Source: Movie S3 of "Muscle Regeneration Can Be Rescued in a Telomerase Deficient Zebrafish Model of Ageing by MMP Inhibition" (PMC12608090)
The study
The authors use telomerase-deficient (tert mutant) zebrafish larvae as a model of accelerated ageing. They injure trunk muscle with a fine needle and film how muscle stem cells respond, with and without drug treatment or macrophage removal.

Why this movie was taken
It is the representative film of a tert mutant larva treated with MMP9/13 inhibitor I (an inhibitor of two matrix-degrading enzymes; 100 µM, given from 24 h before injury and again after it). Wild-type and other tert mutant larvae are in companion movies. The single greyscale channel is pax7a:egfp, a transgene used to show muscle stem cells and cells derived from them. Frames are maximum projections of live confocal stacks, drift-corrected and manually cropped; the slanted area is presumably the injured muscle segment (myotome), but the injury site is not marked. The printed clock runs from 06:40 to 24:35 hours post injury (hpi), about 25 min per frame over 44 frames (the methods state 15 min). Scale bar 50 µm.

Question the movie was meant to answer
How do the GFP-labelled cells behave in number, position, shape and movement after muscle injury in an inhibitor-treated tert mutant?

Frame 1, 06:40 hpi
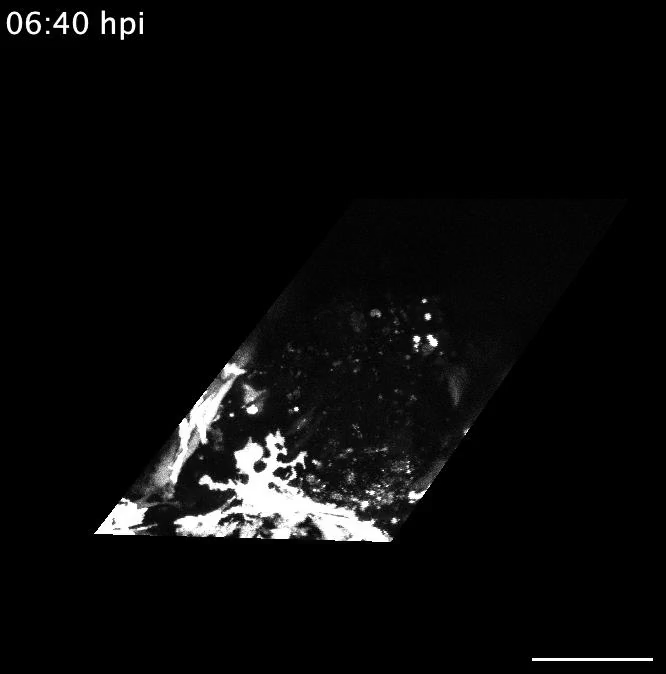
In this trunk myotome, multinucleate fibres span between the vertical myosepta, and Pax7-expressing stem cells lie against the fibres, many at the segment borders. In other larvae, needle injury draws pax7a:egfp cells from the myosepta into the damage, where they proliferate; labelled fibres formed after extensive injury but not after small ones (PMC4548158), so injury size matters and is not known here. Macrophages clear debris and signal to these cells, while proteases such as MMP9 and MMP13 remodel the matrix they cross. Loss of telomerase shortens telomeres and can promote senescence and inflammation. The experiment asks how stem cells behave in that setting when these two enzymes are inhibited.

At 06:40 hpi, few labelled cells occupy the myotome interior. Strong pax7a:egfp signal lies at its margins: elongated cells follow one slanted border, probably a vertical myoseptum, and a dense band lines one end of the segment. The large, branched shape rising from that band may be a xanthophore, since pax7a reporters also label these pigment cells (PMC4920144), or several overlapping cells. Inside, one dim angular cell sits near the bordering cells. Most of the scattered bright dots, only a few micrometres across, are too small to be whole cells and are probably fragments or autofluorescent debris. Recruitment therefore looks limited so far, although one frame cannot show movement or division.

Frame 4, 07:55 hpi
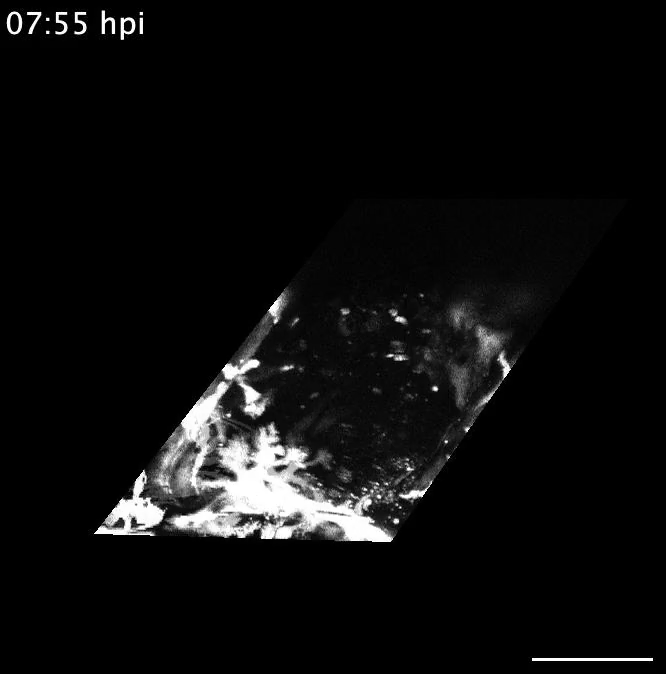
The labelled cells at the myotome edges are active but have not yet moved in to fill the interior. The angular cell inside the slanted border brightens by 07:05 and puts out tapered processes. It then pulls these in and becomes more compact by 07:55, still close to the border. This looks like a stem cell probing its surroundings without travelling far. Beside it, the border cells form rounded lobes, one pointing inward by 07:55, which could be early protrusions or blebs.

Dim pax7a:egfp signal also spreads stepwise along both borders, most clearly the opposite one. Cells may be gathering or raising reporter levels there, but tissue shifting into the imaged depth could look the same. The branched cell keeps its place and outline until 07:30, which fits a xanthophore; its frayed look at 07:55, with doubled curved streaks nearby, is probably larval movement during the scan. No division is visible, and inhibitor effects cannot be judged without the companion larvae.

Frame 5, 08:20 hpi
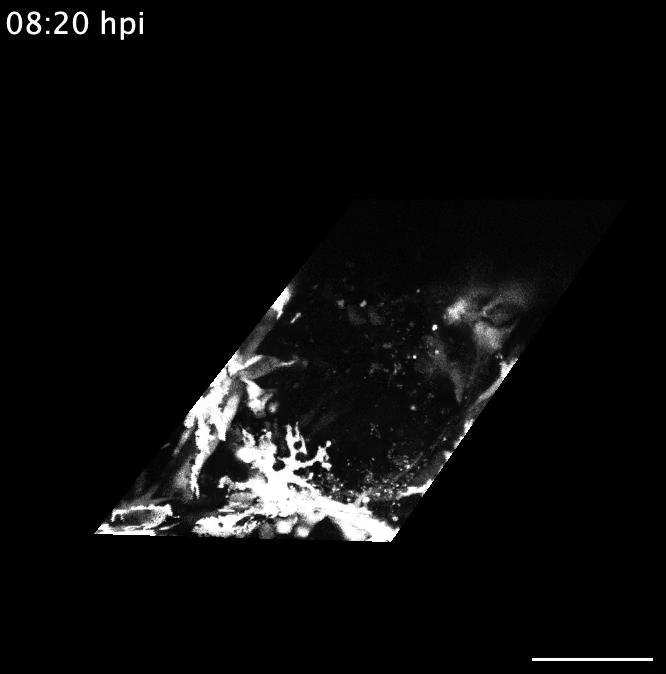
The stem cells along the slanted border now reach into the myotome while staying anchored there. The inward lobe seen at 07:55 has given way to a broad, tapered extension with a thin tip, about 25–30 µm long. This favours a true protrusion over a bleb, probably an actin-driven process exploring the matrix or running along a fibre. A faint streak already lay on this path, so some of the apparent growth may come from the sharper image. The angular cell beside it has not travelled; it keeps its bright body and shows a small rounded lobe on its inner side.

The branched cell again shows crisp, knobbed arms, but it, the dense band and the lower border cells sit about 7 µm along from where they were at 07:30, while the angular cell has shifted by only about 1 µm. Cells at different depths have probably slid past each other as the larva moved, which also explains the frayed look and fits a xanthophore lying nearer the skin than the probing stem cells. Along the opposite border, reporter signal is somewhat stronger, but no distinct cell leaves it. The interior still holds mostly small specks, so protrusion is so far outpacing migration, and no division is evident.

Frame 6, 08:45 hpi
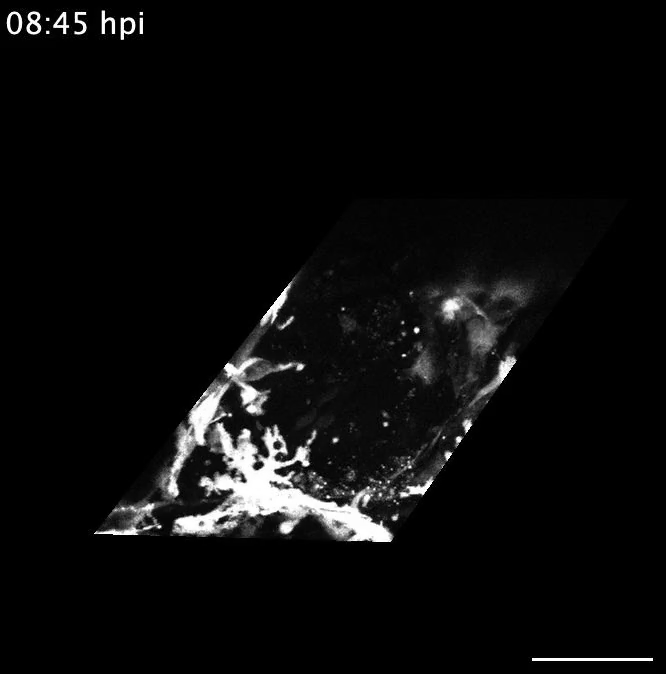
The stem cells at the slanted border are holding their inward reach rather than advancing. The extension seen at 08:20 is still about 30 µm long and rooted at the border, but its tip has become a bright knob. Its broad, dim middle and narrow ends now suggest a spindle-shaped cell body leaning inward, so my earlier description of it as only a protrusion was probably too narrow. The neighbouring angular cell stays put while its inner edge changes from a rounded lobe to short points, and a fine knobbed process appears on a border cell below. Such shape changes without travel fit exploratory actin dynamics with adhesion retained.

The branched cell, the dense band and the lower border cells slide back about 8 µm together, returning to within 1 µm of where they lay at 07:30. Their displacement at 08:20 was therefore a passing tissue shift rather than crawling, and these cells have made no net progress. Near the opposite border, a diffuse patch becomes clearer inside the myotome; it could be a cell entering or a change in imaged depth. No division is evident.

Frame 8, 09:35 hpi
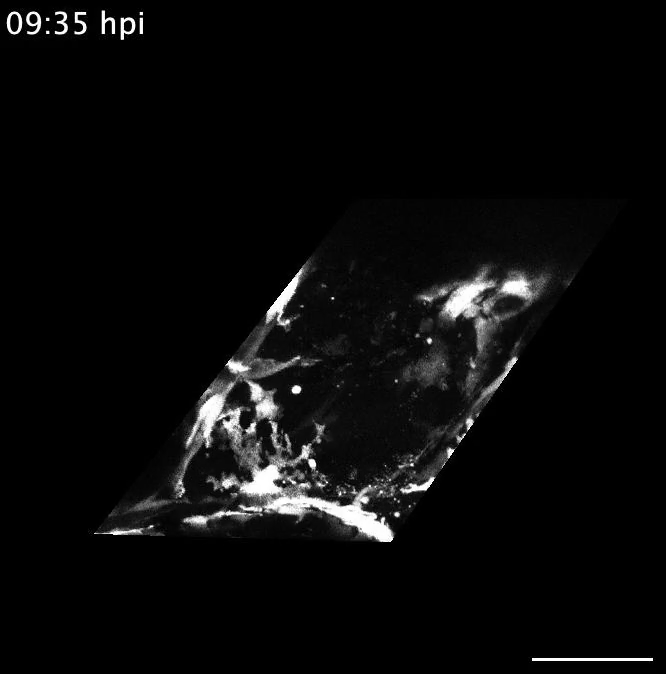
The border stem cells are still probing rather than migrating. The spindle-shaped cell stays rooted at the slanted border while its inner end loses its knob and thins into a faint filament, bringing its reach to nearly 40 µm, probably along a fibre. The angular cell shifts only about 4 µm, as the branched cell's outer arms do, so tissue movement explains this better than crawling. A round body about 4 µm wide appears against it at 09:10 and lies free by 09:35; it could be a shed fragment or drifting debris, but is too small to count as a daughter cell.

Pax7a:egfp signal brightens at the far end of the opposite border, outlining elongated shapes around a dark oval, while the branched cell dims. These opposite changes suggest tissue tilting through the imaged depth, although cell gathering remains possible. A dark gap now separates the branched cell from much of the dense band, so my earlier picture of it rising from that band probably reflected overlap. The diffuse interior patch has not travelled.

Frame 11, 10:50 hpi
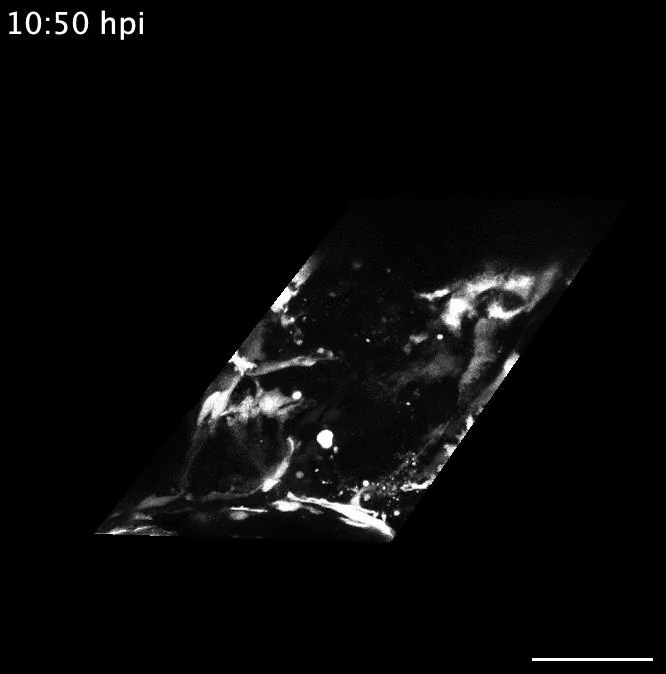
The branched cell breaks down abruptly in this interval, and this is the largest change so far. At 10:00 its arms are intact around a bright, compact core. By 10:25 they have collapsed into a faint veil with scattered fragments, and a round body about 7 µm wide has appeared near where the outer arms ended. By 10:50 the veil has mostly gone while neighbouring cells stay sharp, so a simple focus shift is unlikely. The cell, probably a xanthophore, may have died and fragmented, or retracted and rounded up; with no death or macrophage marker, the cause is open. The curved, tapered process left at its base could be a remnant or an uncovered stem cell.

The stem cells nearby persist. The spindle cell slims but keeps its roughly 40 µm reach and border anchor, and the angular cell extends inward processes without leaving. The diffuse interior patch becomes elongated, possibly a cell aligning along a fibre. The small round body moves about 10 µm and returns, favouring loose or carried debris. No division is evident.

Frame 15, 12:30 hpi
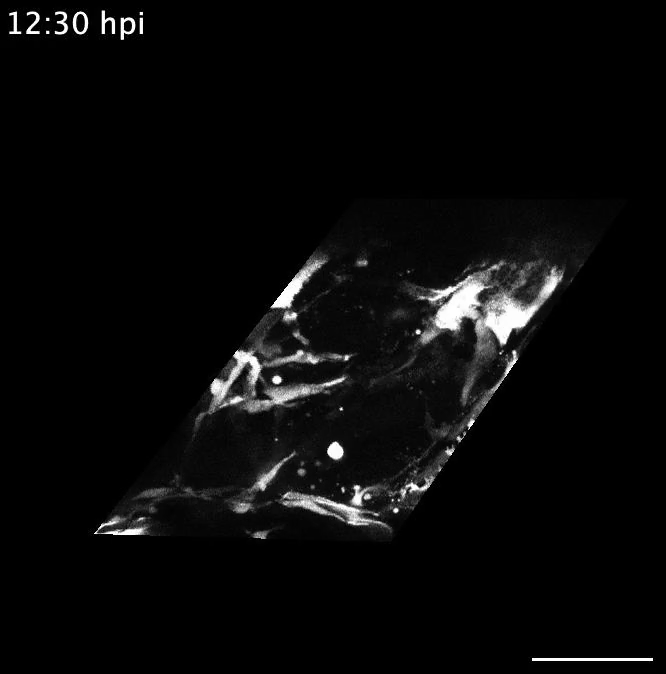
The stem cells at the slanted border are shifting from irregular probing to elongation along a shared axis. The angular cell broadens and then, from 12:05, draws out into a smooth spindle about 40 µm long, nearly parallel to its neighbour, whose tip has advanced only about 6 µm. Both probably follow surviving fibres or their matrix sleeves. Elongation also fits early myogenic commitment, but this reporter cannot show differentiation, and both cells remain near the border.

At the opposite border, labelled cells send a tapered process inward by 11:40, which persists as a thin filament at 12:30. This favours real outgrowth there, although the brighter cluster behind it could reflect gathering, higher reporter levels or tissue tilt.

The curved process left by the branched cell straightens into a stable spindle, making an uncovered stem cell more likely than a remnant. The 7 µm round body blurs and sharpens again, so it has not been cleared. No division is evident.

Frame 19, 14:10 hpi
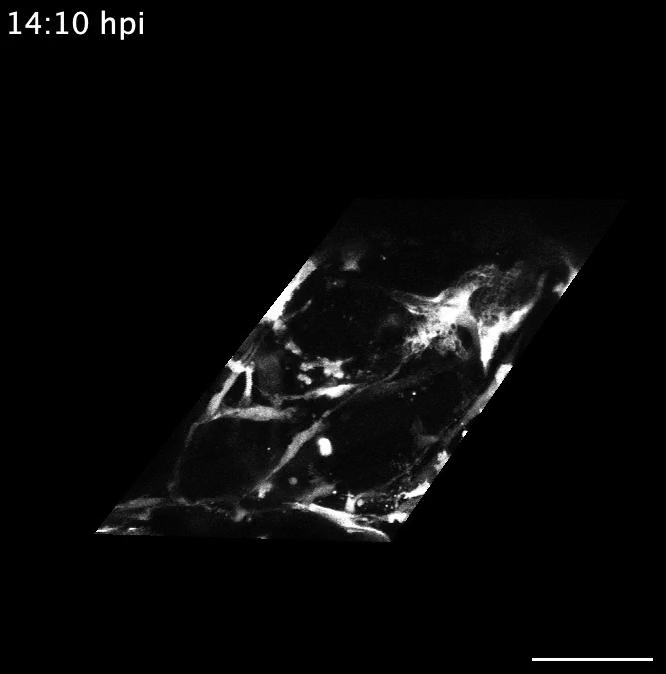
One labelled cell now leaves the margin and enters the myotome, the first clear migration so far. The stem cell uncovered beside the branched cell's remains elongates from 13:20. Its body then detaches from the basal band and shifts roughly 20 µm inward by 14:10. Its leading process lines up with the filament from the opposite border, making an almost continuous strand, probably along a shared fibre or matrix track. Contact or fusion cannot be established. Crossing this tissue shows that migration is still possible under MMP9/13 inhibition.

The upper spindle at the slanted border fares differently: it turns beaded by 13:20 and is a cluster of rounded lumps by 14:10, suggesting death or sharp retraction. Its lower neighbour separates into border-side and inner spindles. These may be daughters, but no rounding was seen, so two overlapping cells sliding apart is equally plausible. At the opposite border, the cluster's inner edge becomes lacy, through spreading or breakdown.

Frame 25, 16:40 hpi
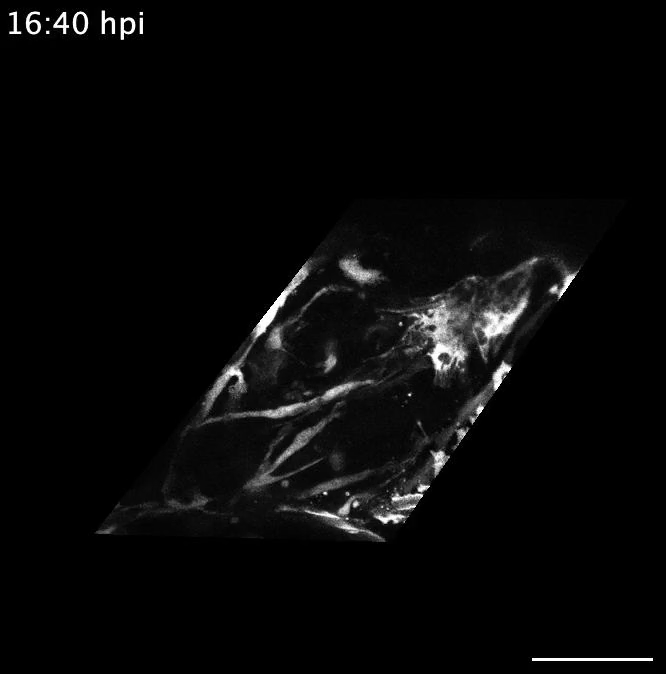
The labelled cells are now settling along shared tracks inside the myotome. The two spindles near the slanted border close their gap by 15:50 into one nearly continuous strand, about 75 µm long, probably aligned end to end along a fibre or matrix sleeve. Fusion is possible but unproven. Another spindle lengthens to about 35 µm from beside the basal band, while a border cell extends a thin curved process inward.

The first migrating cell does not keep its ground: its body advances about 13 µm further by 15:25, then slides back about 25 µm by 16:15, nearly to its base, as its tip leaves the strand. By 16:40 it is moving inward again. A return this large and fast suggests that its rear stays attached while its front loses grip. Two slimmer spindles now flank it, converging on its base. These could be daughters, new arrivals or uncovered neighbours; no mitotic rounding was seen.

The lumpy upper cell condenses, then shrinks to a faint crescent, favouring death and clearance over recovery. The 7 µm body dims from 15:50 to a blurred disc of about the same width, still in place at 16:40, so it has probably slipped towards the edge of the imaged depth rather than been cleared. The opposite cluster develops rounded holes, suggesting vacuoles or gaps between processes.

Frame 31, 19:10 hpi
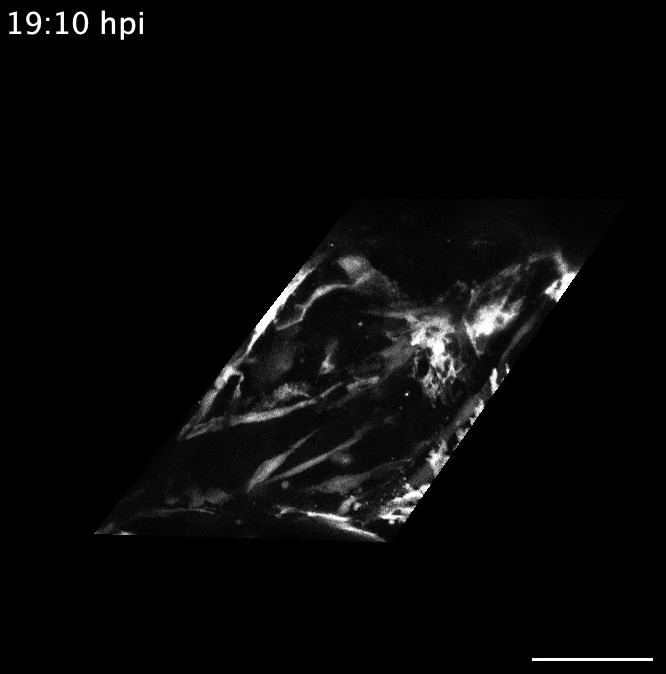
The labelled cells are reshaping in place more than filling the myotome. The first migrating cell is oscillating: its body swells and slides inward along its process to about 40 µm from its base, reaching the long strand by 17:30 and staying forward at 17:55, then drops back by 18:20 and lies at its base by 19:10. This is its second full excursion along the same track, so it can evidently move but has not secured a forward position. A flanking spindle instead lengthens from about 35 to nearly 50 µm, while the other is no longer distinct, through overlap, merging or retraction. Near the basal band, another spindle broadens.

The long strand separates into segments by 19:10, which argues against the fused state I left open and suggests aligned cells pulling apart, or a breaking process. At the far end of the slanted border, the curved process thickens, and a compact labelled cell beside it elongates toward the opposite cluster by 17:55, so filling proceeds there too.

The opposite cluster opens a smooth oval hole at 17:55 that widens to about 18 µm by 18:45, then gives way to lace by 19:10. It may have wrapped an unlabelled cell, possibly a macrophage, or formed a transient vacuole or gap. Its lacy, fingered form raises the possibility of another xanthophore. The faint crescent and the blurred 7 µm disc both persist, so clearance is incomplete. No division is evident.

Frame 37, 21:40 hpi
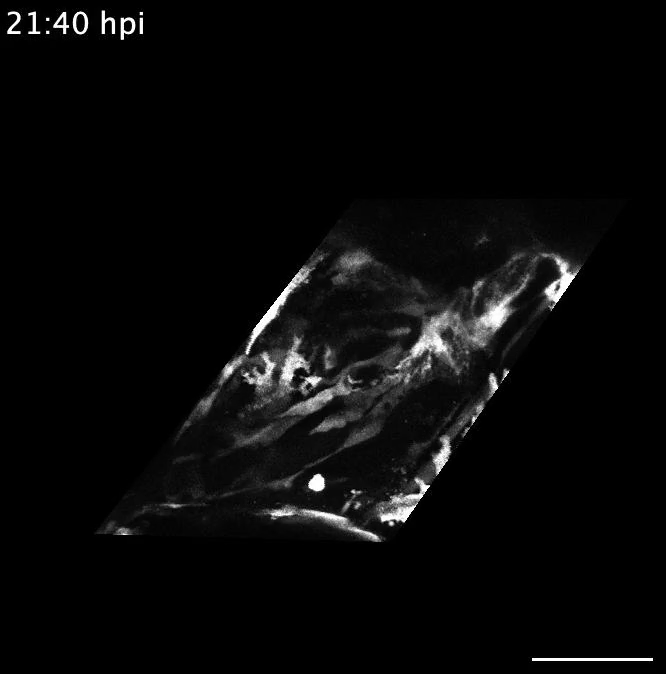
The labelled cells now make their most sustained inward move, with several bodies leaving the margin together. Signal above a fixed level covers about 19% of the central myotome by 21:40, up from about 14% at 19:10. The first migrating cell runs about 30 µm inward between 19:35 and 20:25, to the point where it turned back twice before, but this time it stays and edges farther. Its flanking spindle advances about 20 µm and trails a thin process toward its old base. The border-side spindle also shifts inward roughly 25 µm while the basal band stays still, favouring migration along fibres or matrix tracks over tissue drift. What changed is probably grip, guidance or the matrix ahead, none of which is labelled.

Near the slanted border, faint spiky lobes appear by 19:35, brighten from 20:00 and enclose small dark gaps. Their lacy form suggests a xanthophore or fragmenting cell rather than a spindle-shaped stem cell. The opposite cluster instead withdraws its fringe into a compact fan.

A very bright round body stands out at 20:25, just as the blurred 7 µm disc, still visible at 20:00, vanishes about 8 µm away. It is most likely the same body returning to the imaged depth, not a new death or a cell rounding for mitosis. It measures about 6–7 µm and then shifts toward the base.

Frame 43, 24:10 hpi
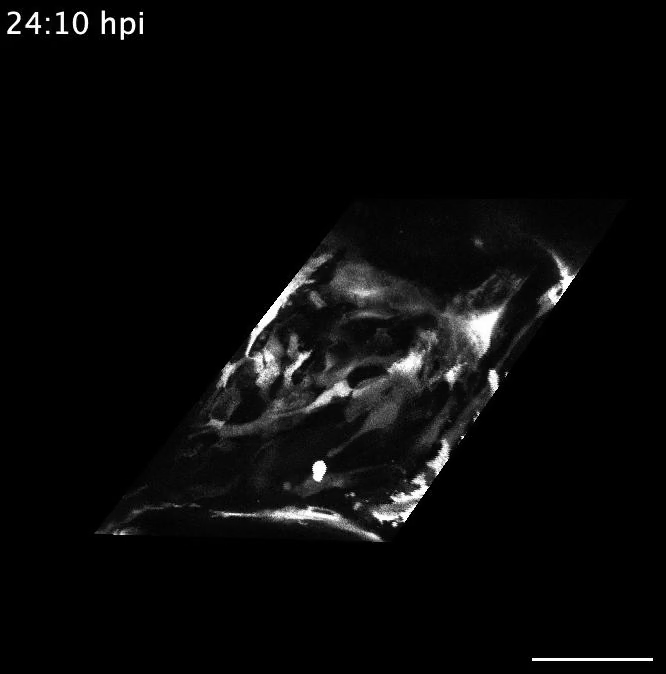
The labelled cells consolidate their inward move and now form a loose network across the central myotome. The flanking spindle keeps its thin tail until 23:45, then withdraws much of it by 24:10, with its body about 15 µm farther in than at 21:40. Such late rear release fits crawling, in which old adhesions let go after the body advances. It overlaps the first migrating cell in one broad patch, so separate cells cannot be counted. The border-side spindle thickens, regains a tail back toward the slanted border by 22:30, and meets the opposite cluster's inner part around an oval gap that persists for over an hour. This strand nearly bridges the segment, but contact or fusion is unproven, and the tail could be a regrown process or a second cell.

The opposite cluster separates into an inner part and a bright, compact outer core, supporting more than one cell.

The bright round body gains a beaded stalk to the basal band by 22:55, gone by 24:10. A labelled process may have tethered or probed it; having kept its size through the movie, it is more likely a long-lived fragment than a mitotic cell. No division is evident, and the share of the central myotome covered has levelled off near 20%, so occupancy since 19:10 probably reflects migration and spreading.

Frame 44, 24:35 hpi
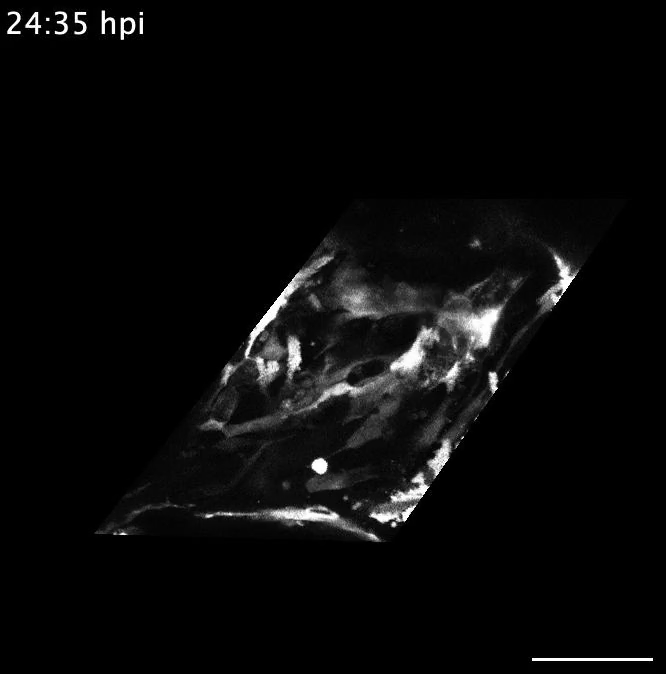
The labelled cells hold their network rather than pushing farther in. The long strand and its oval gap persist, so this arrangement is more than a passing overlap, though neither fusion nor new fibre formation can be shown. The flanking cell pauses: its rear edge lies about 5–8 µm back toward its base, and a fine tail still ends at the same point, so the rear release I described was incomplete. Below it, a dim spindle near the basal band becomes clearer, through spreading or imaged depth.

The lacy cell near the slanted border loses its bridges and condenses into short, blunt blocks, favouring retraction or fragmentation of a pigment cell. The opposite cluster now frames rounded, dim compartments, perhaps vacuoles or enclosed unlabelled cells. The bright body is round again and has not divided or been cleared.

By the end, labelled cells cover about 20% of the central myotome, against about 9% at 06:40, after slow, halting migration with no confirmed division. Part of this is spreading into dim, broad cells, so it does not give a cell count. Whether MMP9/13 inhibition enabled or limited this requires the companion larvae.

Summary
After muscle injury, Pax7-expressing stem cells are known to extend processes, leave the segment borders and enter damaged muscle; labelled fibres formed after extensive injuries but not small ones (PMC4548158). In this inhibitor-treated tert mutant, most strong pax7a:egfp signal lay at the myotome margins at 06:40. From 08:20 to 09:35, border cells reached inward while staying anchored. A branched cell, probably a xanthophore, dimmed from 09:10 and collapsed between 10:00 and 10:25, and a tapered cell became visible at its base. By 12:30 border cells had become parallel spindles, probably guided by fibres or matrix sleeves. The first clear migration came by 14:10, but this cell twice ran about 40 µm from its base and fell back, by 16:15 and again by 19:10. Several bodies moved in together between 19:35 and 20:50 and stayed. By 24:10–24:35, labelled cells formed a loose network nearly bridging the segment. One upper spindle became lumpy and shrank between 13:20 and 16:40, probably through death. Fusion and new fibres were not shown.

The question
The movie answers this partly. Number: cells cannot be counted in projection, but signal above a fixed level covers about 9% of the central myotome at 06:40, about 14% at 19:10 and about 20% from 20:50 on. No division was confirmed, although a brief one could fall between frames, so the gain probably reflects migration and spreading. Position shifts from margins to the central myotome. Shape changes from angular or lobed to elongated spindles (12:30, 19:10), then to broader, overlapping cells (24:35). Movement is halting, with anchored probing, repeated retreats, then a lasting advance from 19:35. Migration is therefore possible under this treatment. In the companion movies, an untreated tert larva already has spindles in the interior at 06:40, and the wild-type larva ends with broad, fibre-like labelled bands that this larva lacks. With one larva per group and different crops, this cannot show whether the inhibitor restored, limited or did not affect the response.

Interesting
1. The branched cell collapses within about 25 minutes, leaving a 7 µm round body that apparently lasts to the end: it dims to a blurred disc from 15:50 to 20:00 and is bright again at 20:25. A similar bright lobed cell disappears by 09:35 in the wild-type companion, so the loss need not reflect the mutation or the drug. Identity and cause, such as death, retraction or light damage, are uncertain. A xanthophore marker, a death reporter and labelled macrophages would test why the body is not cleared.

2. The first migrating cell makes two excursions about three hours apart along one track before it holds its third, as neighbours advance with it. Rear adhesion may pull it back until matrix or guidance changes; several cells share this track, so identities could be confused. Confidence is moderate. Faster 3D imaging with membrane, nuclear and laminin labels, across treated and untreated larvae, could separate these.

3. The cluster at the opposite border frames rounded dark compartments, including an 18 µm hole by 18:45 and dim ones at 24:35. Labelled cells could be wrapping macrophages or fibre remnants, or a pigment cell could be vacuolating. Confidence is low. Macrophage, fibre and pigment-cell reporters, plus macrophage removal, would distinguish these.

